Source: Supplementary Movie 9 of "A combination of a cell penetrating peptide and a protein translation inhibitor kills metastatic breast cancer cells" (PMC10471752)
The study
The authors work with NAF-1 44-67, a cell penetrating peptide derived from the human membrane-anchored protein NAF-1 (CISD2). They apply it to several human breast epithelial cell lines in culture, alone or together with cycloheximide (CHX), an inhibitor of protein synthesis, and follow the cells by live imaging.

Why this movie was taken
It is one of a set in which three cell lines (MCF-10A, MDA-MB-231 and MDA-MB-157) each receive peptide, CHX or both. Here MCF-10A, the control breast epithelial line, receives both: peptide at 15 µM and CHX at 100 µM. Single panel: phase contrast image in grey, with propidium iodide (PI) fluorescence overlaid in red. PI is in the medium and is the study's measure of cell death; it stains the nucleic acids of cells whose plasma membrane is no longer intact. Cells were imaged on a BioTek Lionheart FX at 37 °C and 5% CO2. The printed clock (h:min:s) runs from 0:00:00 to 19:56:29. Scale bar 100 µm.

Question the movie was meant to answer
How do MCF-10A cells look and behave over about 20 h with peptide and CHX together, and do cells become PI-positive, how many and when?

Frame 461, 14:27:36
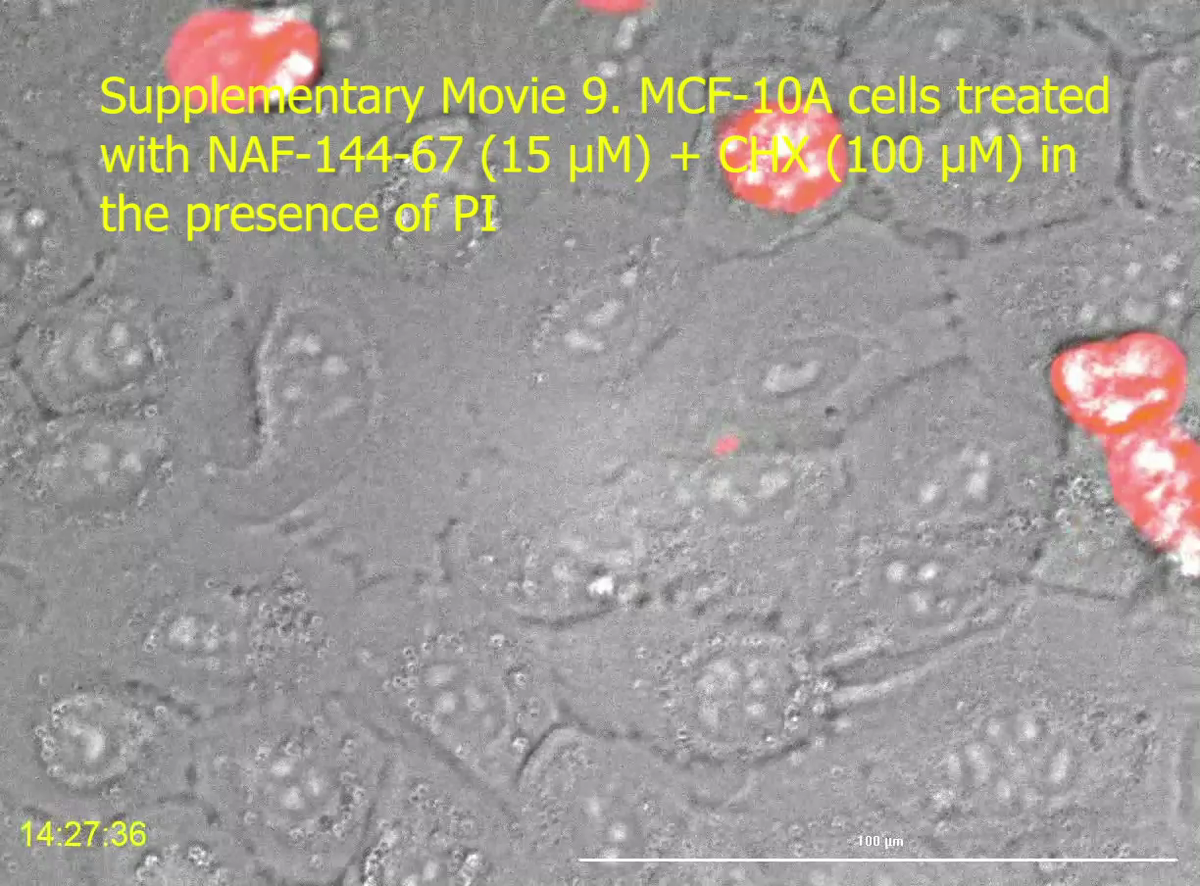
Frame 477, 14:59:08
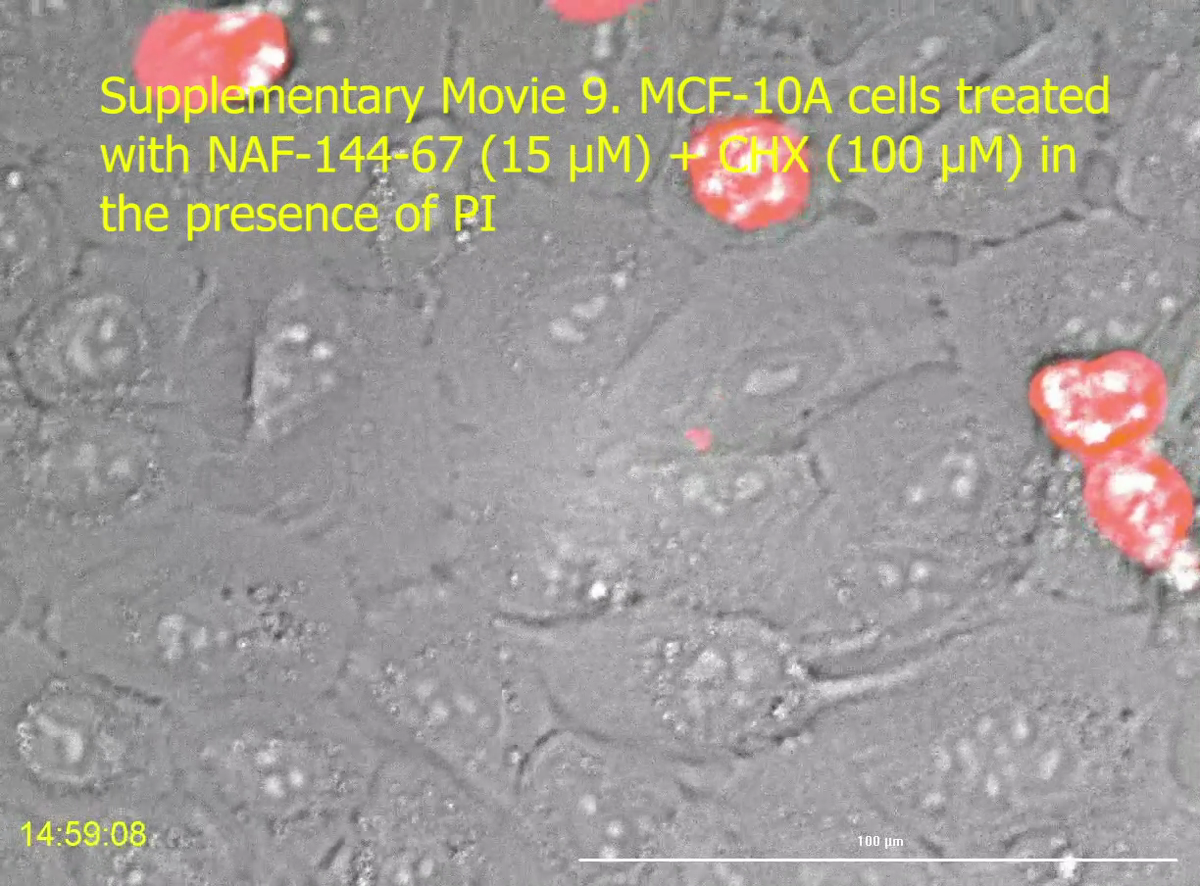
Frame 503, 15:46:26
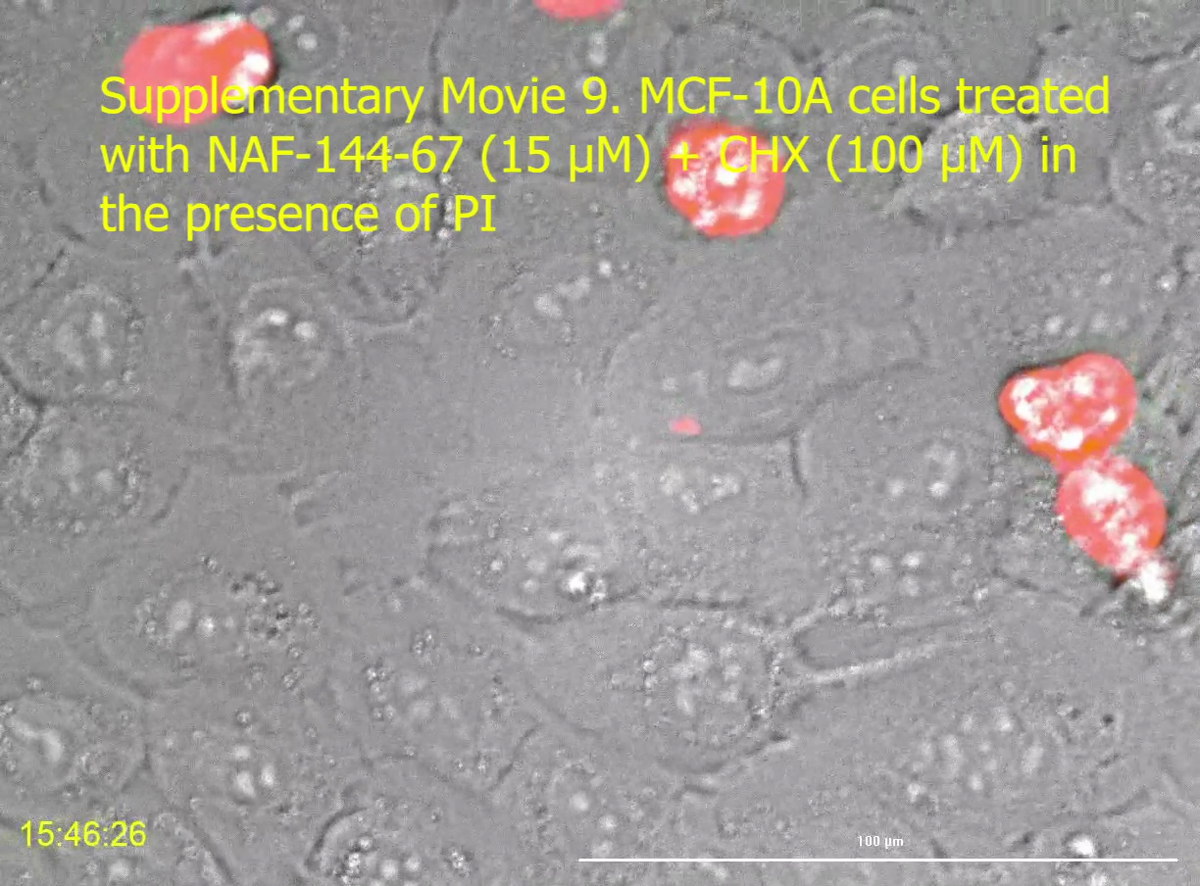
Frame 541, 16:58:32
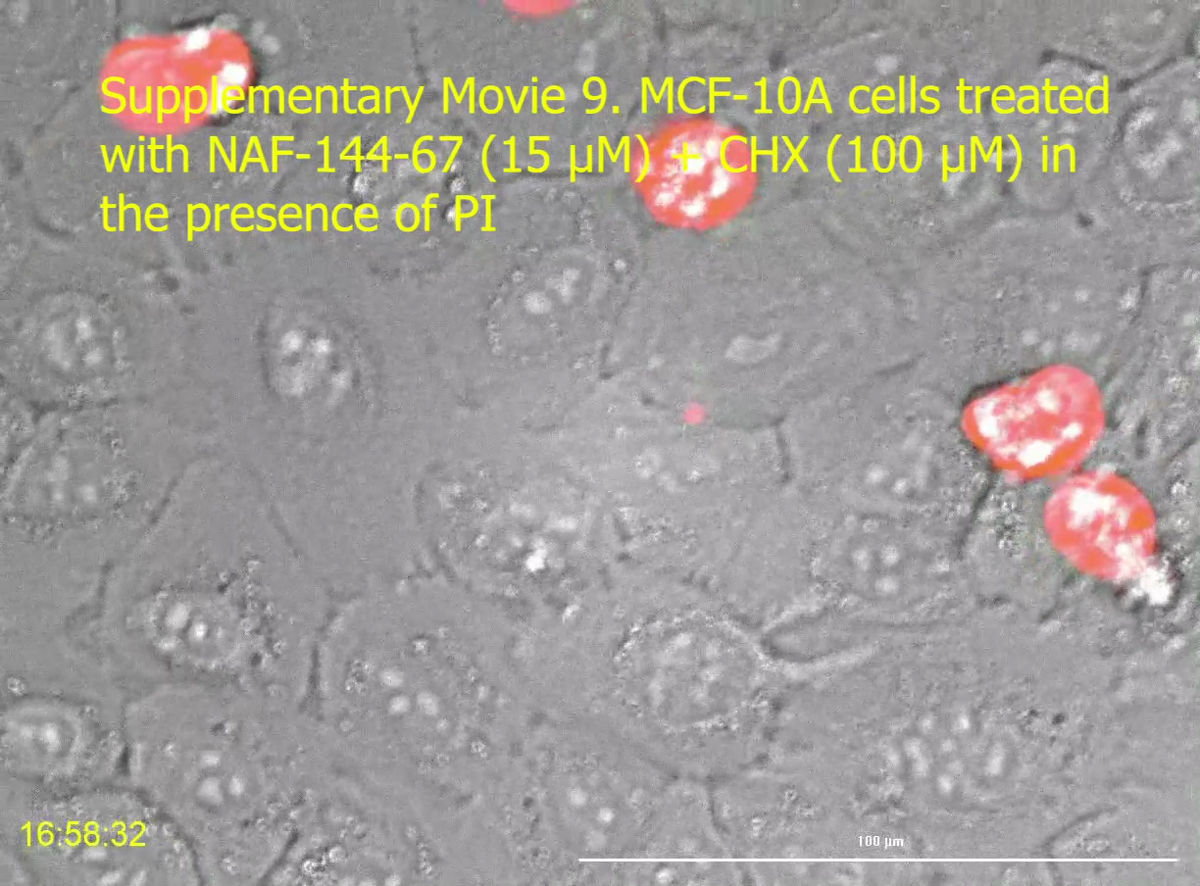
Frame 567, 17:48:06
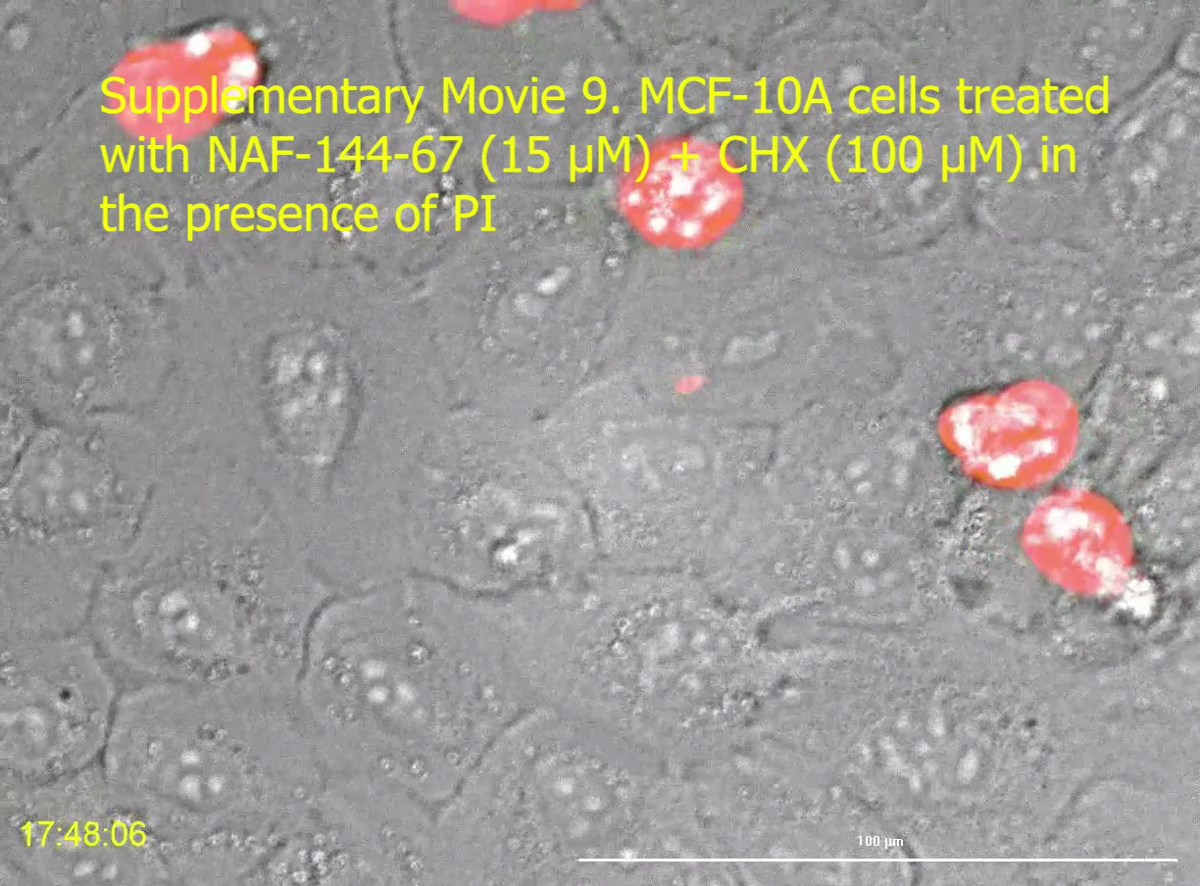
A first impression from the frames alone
A cell becomes two nucleated PI-negative compartments after more than 15 h in CHX. Seen: an angular cell thickens by 15:21, pinches at about 15:32-15:35, and flattens into two neighbours separated by a seam, with nucleolus-like spots on both sides. No PI enters. Established: a new mitosis normally needs freshly made cyclins, and cells usually round and lose their nucleoli. Inference: this could be escape from an incomplete block, very slow G2 progression on stored cyclin, traction-driven fission of a binucleate cell, or two overlapping cells separating. The angular shape and the nucleoli seen shortly before argue against ordinary mitosis.

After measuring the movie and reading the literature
Breast cells still divide late under cycloheximide
In each of two recordings of a normal-like breast cell line labelled as containing a high dose of a protein-synthesis blocker, one cell is seen to split in two like an ordinary dividing cell after 15 to 17 hours; whether protein synthesis was really blocked at that time is untested.

First, what could not be tested: no DNA, membrane, cyclin or translation label exists in these files, so chromosome segregation and the state of the protein-synthesis block are not shown. What is shown is two cells splitting, one in each of the two MCF-10A movies labelled 100 µM cycloheximide.

In Movie 9, masking the caption reveals one flat polygonal cell with one visible central cluster of nucleolus-like spots up to about 14.8 h, followed back coarsely to about 12.5 h. The spots become indistinct, edges pull in, and the body thickens without becoming a ball. There is no furrow at 15:28:25, a furrow at 15:32:56, a narrow neck at 15:35:11 and two bodies at 15:39:41. Both are flat by 15.9 h. A seam with a midbody-like spot follows, and spots reappear on both sides. Contrast rises more than two-fold and returns while two other boxes stay level, with no PI signal. The detector that finds the obvious division at 0:00 finds this event too.

I read this as mitosis with incomplete rounding. The first reader held the angular shape and late nucleoli against that, but neither excludes it. The reader's refutation test, two outlines before 15:00, was looked for and not met. Against my reading, the caption crosses the nucleus and a bright patch remains there at 15.2-15.4 h, so loss of nucleoli is not clean and a hidden second nucleus is not ruled out.

In Movie 8, cycloheximide alone, a cell cut by the frame edge contracts from about 16:02 and furrows at 16:42-16:47; its left part flattens later. In that one cell, peptide was not needed. No division was found in 2 of 2 MCF-10A movies without cycloheximide. That result counts against any claim about rates: division is rare here with or without the drug.

The cause is open. Incomplete or fading inhibition is the simplest inference. Against it, the paper shows cycloheximide lowering velocity, vesicles and protrusion velocity in MCF-10A, so the drug works at least in part. Late G2 escape on stored proteins, or a wrong dose or label, also fits.

The passages, Figs 6 and 7, and MOESM1 and 2 that I opened do not report division or a translation check; Figs 1-5 and 8 and MOESM3 were not opened. The nearest opened paper reports G2/M depletion in C6 glioma under low cycloheximide. What remains is a modest caution: puromycin labelling at 15-20 h is needed before reading these wells as fully translation-blocked.

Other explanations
Rivals for the cause (given mitosis): (1) G2 cell entering late on stored proteins, about 25%. For: no other division was noticed between the 0:00 division and 15 h in Movie 9, or before 16 h in Movie 8, which fits a long delay, though it fits drug loss equally. Needs a cyclin reporter plus puromycin. (2) Wrong dose or mislabelled movie, about 10%; two movies would have to be affected. The remaining 15% is undetermined. Rivals for the event itself (together about 12%): (3) traction fission of a binucleate cell, about 5%: only one central spot cluster seen before, but the caption could hide part of a second nucleus. (4) Two overlapping cells uncoupling, about 4%: no second outline seen in frames 397-493, so the first reader's refutation test did not refute. (5) Blebbing or apoptosis, about 2%: no PI in the box, both parts flatten and are present at 599. (6) Artefact, about 1%: other boxes are flat.

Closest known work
Nearest opened: PMC3009684 (passages): C6 glioma in low CHX; G2/M cells depleted after 24 h by flow cytometry, death at high dose. Same drug; differs in cell, dose and population readout, and points the opposite way (fewer cells reach G2/M). PMC6039720 (opened for CHX and translation terms, only a bibliography hit; abstract says CHK1 and p38 inhibition allows premature CDK activation). PMC7265243 (abstract only): cells lacking cyclin B can enter mitosis. Lead from memory, not found and not tested: Lockhead et al. 2020, that the G2 need for protein synthesis reflects a p38 checkpoint. What is left as new: only two filmed late divisions in MCF-10A labelled as 100 µM CHX; no mechanism.

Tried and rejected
Contrast detector in Movies 1 and 7 gave too many hits, so they were scanned by eye every 8 frames. In Movie 8 the detector flagged only the contraction (frames 511-527), not the furrow, because the bottom strip was excluded; the furrow is a visual call. Comparing rates is rejected: 1 late event per CHX field, 0 in 2 fields without CHX, cells not counted. Movie 8 is out of focus for long stretches up to about 12.5 h, so earlier divisions could be missed. Movie 11 was not scorable because rounded cells repeatedly touch and part. Only every second frame of Movies 8 and 9 was decoded, so timing is good to about 2-5 min.

